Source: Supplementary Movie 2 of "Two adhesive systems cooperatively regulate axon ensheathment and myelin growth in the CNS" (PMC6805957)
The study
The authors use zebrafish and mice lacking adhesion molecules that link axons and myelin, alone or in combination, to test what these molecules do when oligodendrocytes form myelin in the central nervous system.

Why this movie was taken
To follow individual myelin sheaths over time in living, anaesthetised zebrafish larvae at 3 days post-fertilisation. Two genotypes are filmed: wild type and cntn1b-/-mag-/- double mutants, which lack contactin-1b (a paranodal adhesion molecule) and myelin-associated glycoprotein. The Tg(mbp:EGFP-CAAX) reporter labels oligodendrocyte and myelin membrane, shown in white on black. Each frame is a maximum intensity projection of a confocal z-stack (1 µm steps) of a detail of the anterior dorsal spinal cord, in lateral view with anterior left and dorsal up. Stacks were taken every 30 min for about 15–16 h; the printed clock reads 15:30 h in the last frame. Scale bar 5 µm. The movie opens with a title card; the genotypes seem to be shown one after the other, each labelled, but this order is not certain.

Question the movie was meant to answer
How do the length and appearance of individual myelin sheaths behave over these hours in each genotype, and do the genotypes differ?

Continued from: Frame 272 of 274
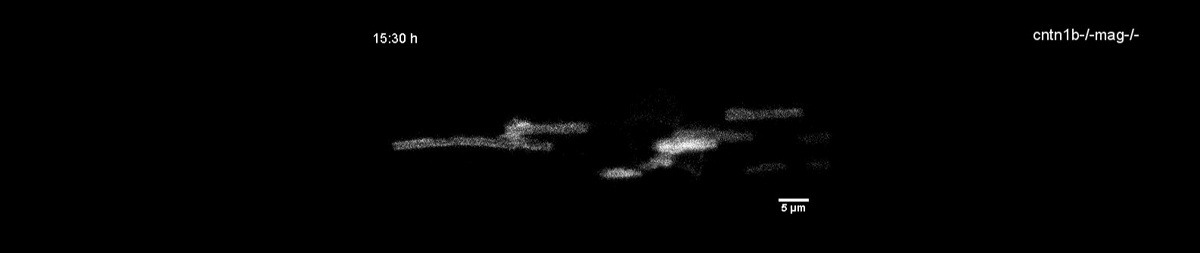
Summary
Oligodendrocytes wrap axons and lengthen each sheath by pushing its edges along the axon, which needs adhesion that holds yet lets the edge advance. The wild-type cell (00:00 to about 14:30 h) already had long sheaths and extended them in bursts. Its long ventral sheath moved its anterior end about 5 µm by 02:00 h and roughly 20 µm overall, and the sheath beside it advanced about as far, while posterior ends stalled from about 04:00 h. There a second oligodendrocyte's sheaths appeared from 02:00 h and brightened severalfold. Growth slowed after 13:00 h. One short tethered segment rounded up, faded from 12:00 h and was gone by 14:00 h. A reporter-rich ball formed on another short sheath at 07:30 h and was gone by 11:00 h. A third short sheath, in single file between two longer ones, shrank from nearly 5 µm at 04:30 h and was no longer separate by 07:00 h.

The double-mutant cell (00:00 to 15:30 h) had mostly 6–15 µm sheaths. The best gained 3–5 µm; from about 02:00 h several slid, or gained at one end while losing at the other. One short segment collapsed to a rounded patch after 14:00 h, but its membrane remained.

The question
The movie answers this partly. Wild-type sheaths lengthen substantially, with even calibre and close confinement to a presumed axon; compare frames 32 and 104, where the long ventral and upper anterior ends both advance well beyond the cell body's small shift. Mutant sheaths remain short: between frames 160 and 272 the dorsal posterior sheath gains only about 2 µm while shifting anteriorly, and the stepped anterior membranes look overlapping, with a bridge toward the neighbouring sheaths from 08:30 h. The genotypes shown therefore differ in elongation and appearance. In other zebrafish, loss of Caspr, contactin's paranodal partner, also roughly halves elongation speed (0.36 to 0.16, as reported) and leaves more sheaths shrinking (PMC6912162), so slower growth is plausible here. One cell per genotype, different starting lengths, unlabelled axons and no single mutants leave cause, frequency and each molecule's share unresolved.

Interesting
First, wild-type growth became one-sided, and a short sheath between two neighbours was lost as one of them advanced about 3 µm into its space. Neighbours may block or displace each other; I am confident of the sequence, less of the cause, because the short sheath may have withdrawn first. Ablating one neighbour with axons labelled would test whether the short sheath survives and whether stalled ends resume growth.

Second, the wild-type tethered segment rounded up and faded in place rather than being reeled in. It may drain through its tether or be eaten by microglia, which engulf developing zebrafish myelin (PMC8144722). I am confident it disappeared, unsure how. Faster imaging with labelled microglia, with and without microglial depletion, would separate these.

Third, mutant sheaths shifted along the cord at nearly constant length, sometimes in opposite directions while the cell body stayed put. Whole sheaths may slide, or one edge may advance as the other withdraws. I am fairly sure of the movement, unsure of the mechanism. Photoconverting a stripe of sheath membrane, with axons and paranodes labelled, would help distinguish them; single mutants and rescue would test which adhesion matters.

